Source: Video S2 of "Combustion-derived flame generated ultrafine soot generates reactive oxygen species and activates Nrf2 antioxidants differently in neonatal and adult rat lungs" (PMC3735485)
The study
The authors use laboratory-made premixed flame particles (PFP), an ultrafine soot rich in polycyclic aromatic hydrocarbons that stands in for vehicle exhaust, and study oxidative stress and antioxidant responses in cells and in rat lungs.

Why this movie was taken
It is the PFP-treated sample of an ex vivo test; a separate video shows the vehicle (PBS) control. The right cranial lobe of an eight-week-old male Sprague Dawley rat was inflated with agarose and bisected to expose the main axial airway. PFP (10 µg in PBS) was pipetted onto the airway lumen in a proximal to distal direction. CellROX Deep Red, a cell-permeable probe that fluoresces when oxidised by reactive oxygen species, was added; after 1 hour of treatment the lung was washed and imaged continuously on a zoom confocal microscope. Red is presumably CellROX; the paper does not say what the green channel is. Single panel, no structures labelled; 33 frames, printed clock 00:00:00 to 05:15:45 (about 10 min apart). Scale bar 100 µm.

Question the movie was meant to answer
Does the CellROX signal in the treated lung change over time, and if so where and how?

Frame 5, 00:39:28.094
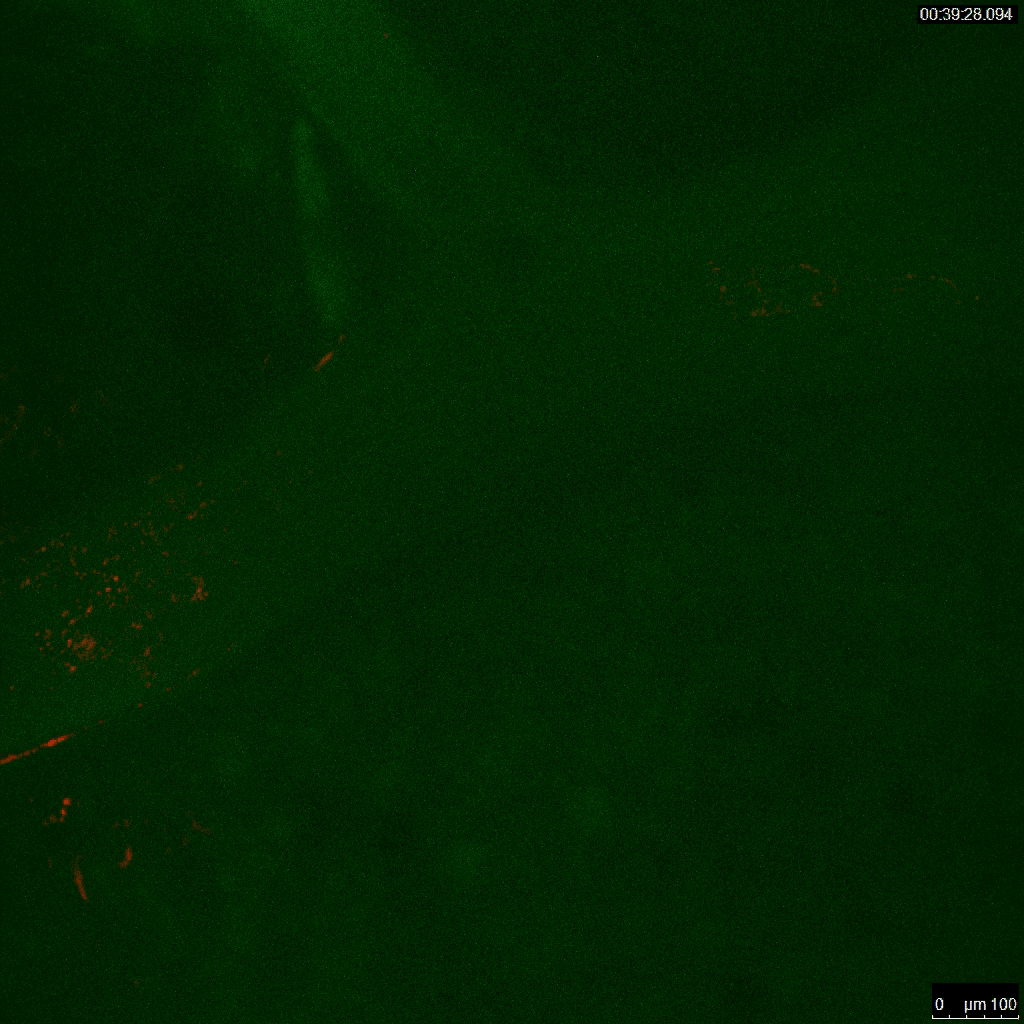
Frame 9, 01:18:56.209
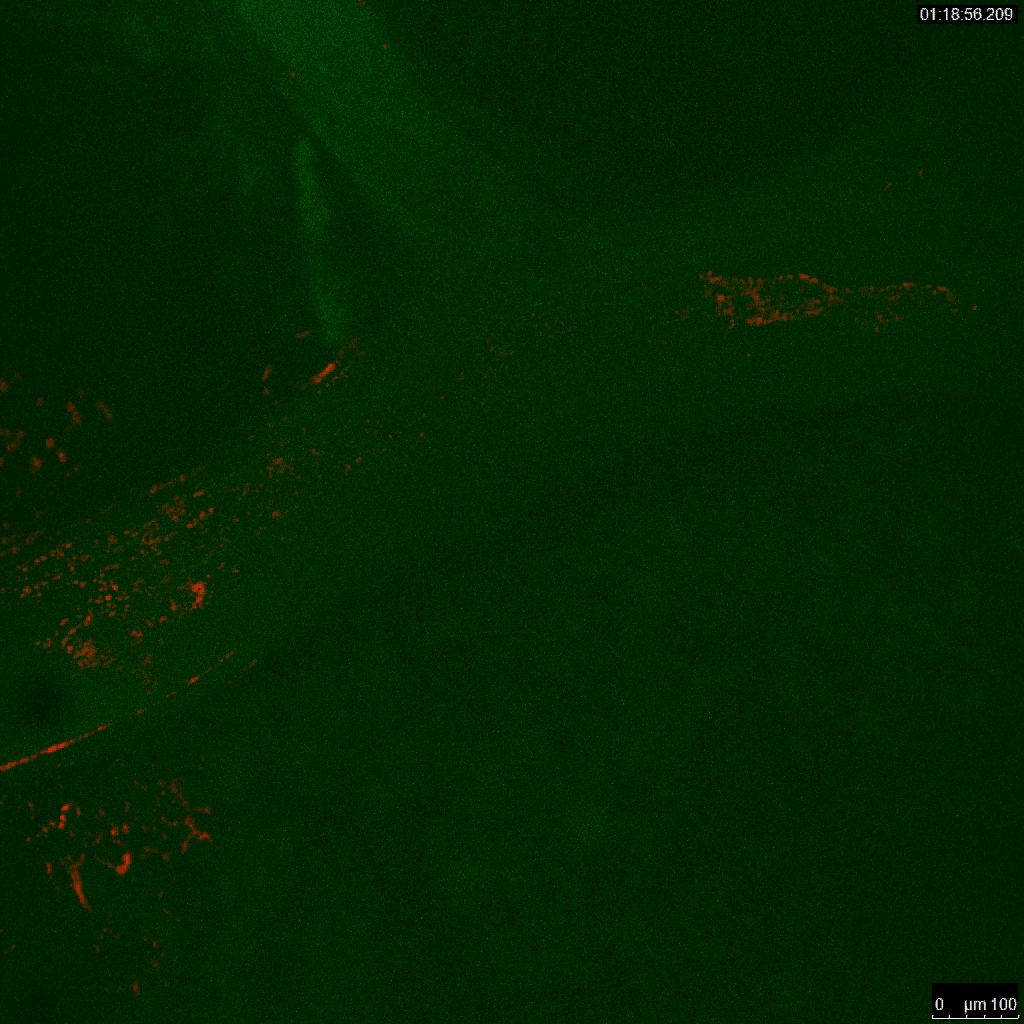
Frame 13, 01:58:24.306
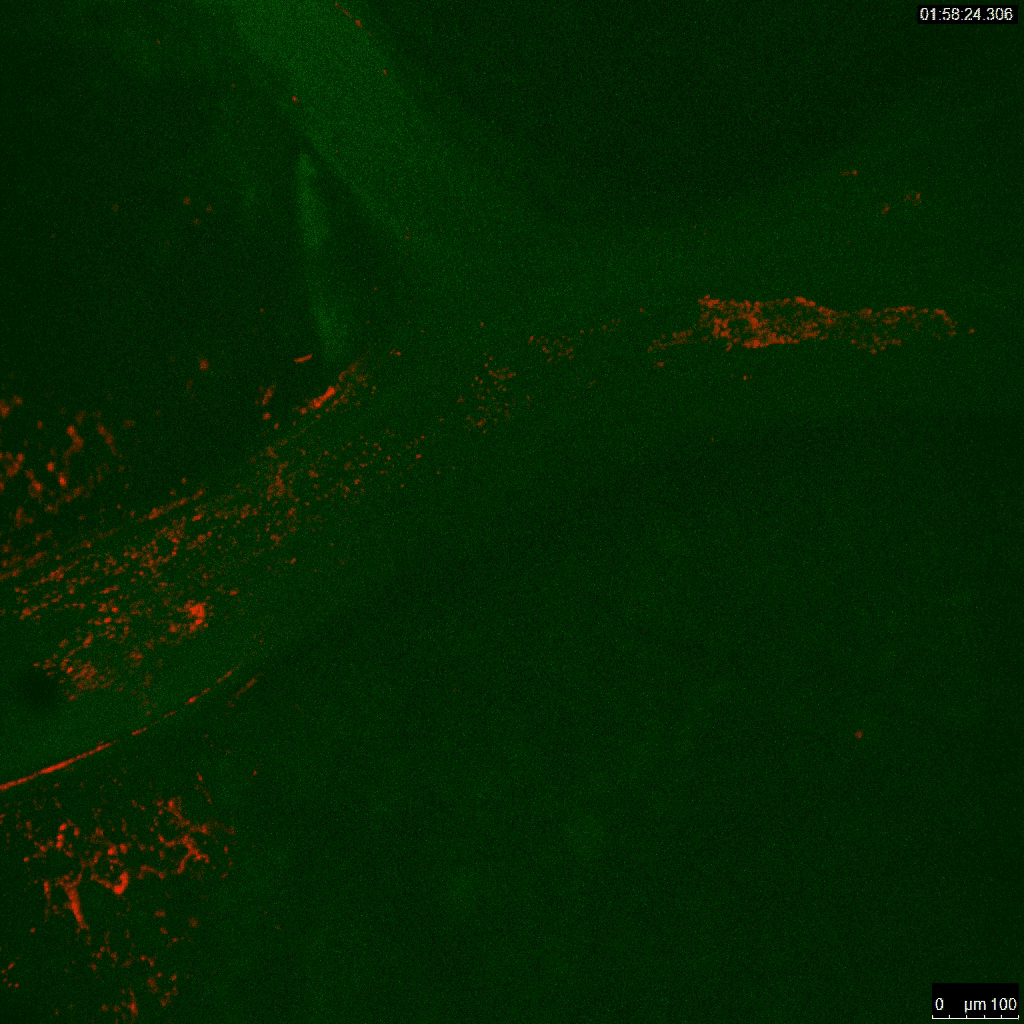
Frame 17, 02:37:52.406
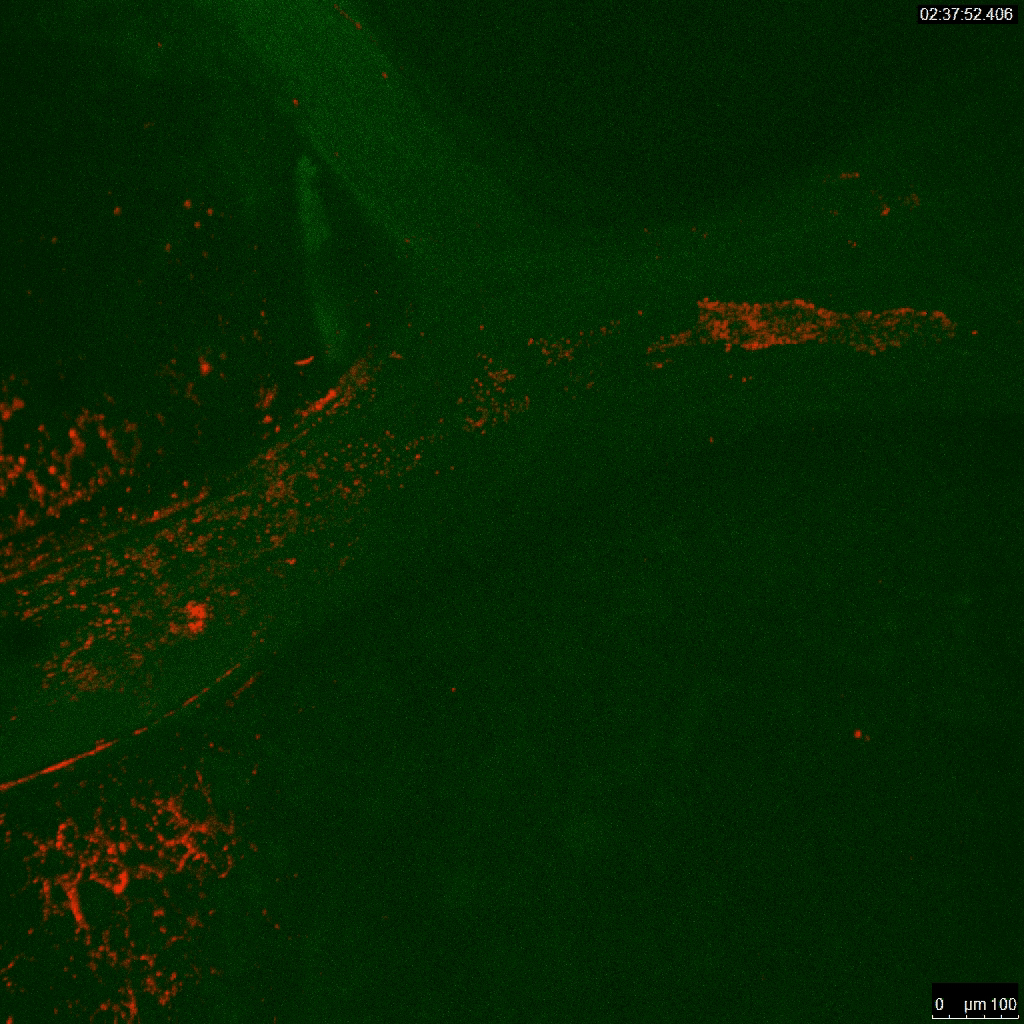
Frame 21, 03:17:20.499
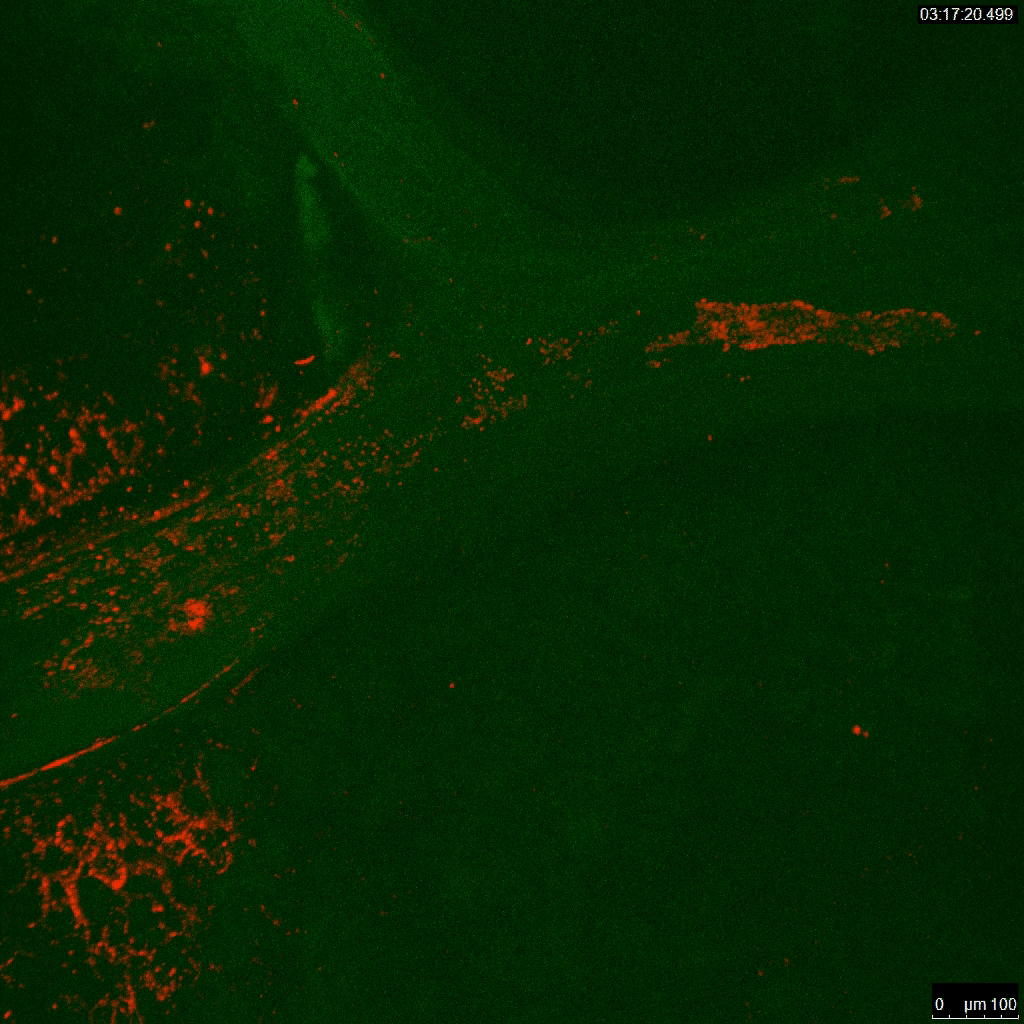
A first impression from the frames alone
One late-starting compact focus becomes the brightest site and keeps enlarging after most regions level. Seen: this site is not prominent in the first three frames. It condenses at about 30-40 min, becomes the brightest spot in the lining, then broadens with a granular fringe through 05:06. Inference: it could be a soot aggregate stressing adjoining cells, a dying or extruding cell cluster, a neuroepithelial body, or phagocytes gathered on a deposit. Its continued rise shows that some unoxidised probe is still available locally, so total probe depletion cannot explain the levelling elsewhere.

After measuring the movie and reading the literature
Growing red spot is the paper's arrowed patch
In the one soot-treated lung filmed, a small spot in the airway lining does become the brightest site and slowly widens, but it is not unusually late, its centre nearly levels off, and the paper already marks it with an arrow as a patch of stressed cells that grew.

What cannot be tested comes first. The movie has no viability, particle or cell-type label, no z-stack and no antioxidant arm, and there is one treated lobe and one control. So what the spot consists of, and whether soot caused it, is untested.

What is seen: in the soot-treated rat airway one compact red spot stands out (1 spot, 1 movie). After following the tissue, which slides about 45 pixels, the spot is absent in the first two frames, detectable at 20-30 minutes, and by frame 32 is the brightest place in the field, 186 after smoothing against 133 for the next. Its area above a fixed level grows from 28 to about 2,400 square micrometres.

Two parts of the first reader's description fail. The spot is not a late starter: 74 of 96 bright tiles begin later, although among 19 nearby tiles only 8 do, so locally it is average. Nor does it rise while most regions level: 39 of 96 tiles rise more late in the movie, only 24 of 96 rise less than 10%, and the field is still brightening. Its centre gains only 11% and is close to the display ceiling.

What continues is a dimmer fringe on the distal side. From frame 21 to 31 the north-east ring doubles while the south-west hardly moves, and the centre of new signal shifts about 21 micrometres distally. Glare would not be so lopsided. Steady texture and little late drift argue against focus change but do not exclude it.

The likeliest reading, about 0.55, is a cluster of stressed lining cells, with mainly distal neighbours joining as brightening advances. Two tests qualify it. Onset rises with distance from the spot (rho 0.29), but no more than around 20 other spots (95th percentile 0.34). Yet the fringe is more lopsided than at 6 of 6 other spots, so general distal brightening may not be the whole story. Cell-to-cell spread is known in cultured cells (PMC5292780; PMC3402439) but is not shown here. The argument against probe depletion is weak, since moving oxidised dye would also widen the fringe.

The PBS control shows no compact spot inside its airway (0 of 1), but has late, bright, growing patches at its margins, at lower magnification.

The paper already reports this. Arrows in Figure 2E and 2F point at this very spot, larger at 4 hours than at 2, and the legend says such patches increased over time. Only the kinetics and lopsidedness are additional.

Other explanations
(a) Tissue moving into the optical section: 0.18. For: about 45 px of drift and deformation that differs between regions, and lopsided growth is what a tilting surface would give. Against: most drift is over by frame 14 while the fringe grows through frame 32, and the fine-texture ratio in the fringe is nearly steady (0.59-0.69 from frame 8 on, 0.73 at the end). No z-stack; not excluded. (b) Glare or display clipping: 0.05. Against: in frames 21-31 the core rises about 5% while the north-east ring doubles and the south-west barely changes. Clipping does affect the core reading. (c) Dying or sloughing cells, soot deposit, neuroepithelial body or phagocyte cluster as the specific cause: 0.12 together, none separable. The paper mentions minor sloughing of CellROX-positive cells in its video without placing it. (d) Handling or light stress unrelated to soot: 0.10 as sole cause; PBS also brightens at margins and parenchyma, the paper suggests dissection trauma or instability during continuous imaging for the mild parenchymal staining it saw, and 488 nm was the imaging line.

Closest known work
Nearest is PMC3735485 itself (opened): the same focus, arrowed and described as increasing. Left as new: measured onset, area growth and the distal lopsidedness, in 1 spot. PMC3402439 (opened): in endothelial monolayers a confined oxidative insult spread through gap junctions for hours over hundreds of micrometres, with the circle of dead cells growing about 20 um/h; same idea of local spread, but cultured cells, an imposed light injury and inhibitors tested. PMC5292780 (opened): 488 nm stimulation of one retinal pigment epithelial cell raised CellROX Green and H2DCFDA in neighbours; same probe family and light line, but seconds to minutes and deliberately targeted. Searches 15-18, 22 and 23 showed no other ex vivo airway CellROX focus; those hits were seen only as titles and openings.

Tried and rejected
Radial spread from the focus: inside the null range of 20 other spots. Focus as a late starter: rejected, 74 of 96 tiles start later, though only 8 of 19 nearby ones do. Focus as an exceptional late riser: rejected, 39 of 96 tiles rise more. Glare around the core: rejected from the lopsided ring. Green channel searched for a deposit or shadow at the site: nothing visible, but compression flattens green under bright red. Limits: tile curves follow the focus's drift, so distant tiles carry motion error; the 6 comparison spots share one neighbourhood and the highest may share the fringe.

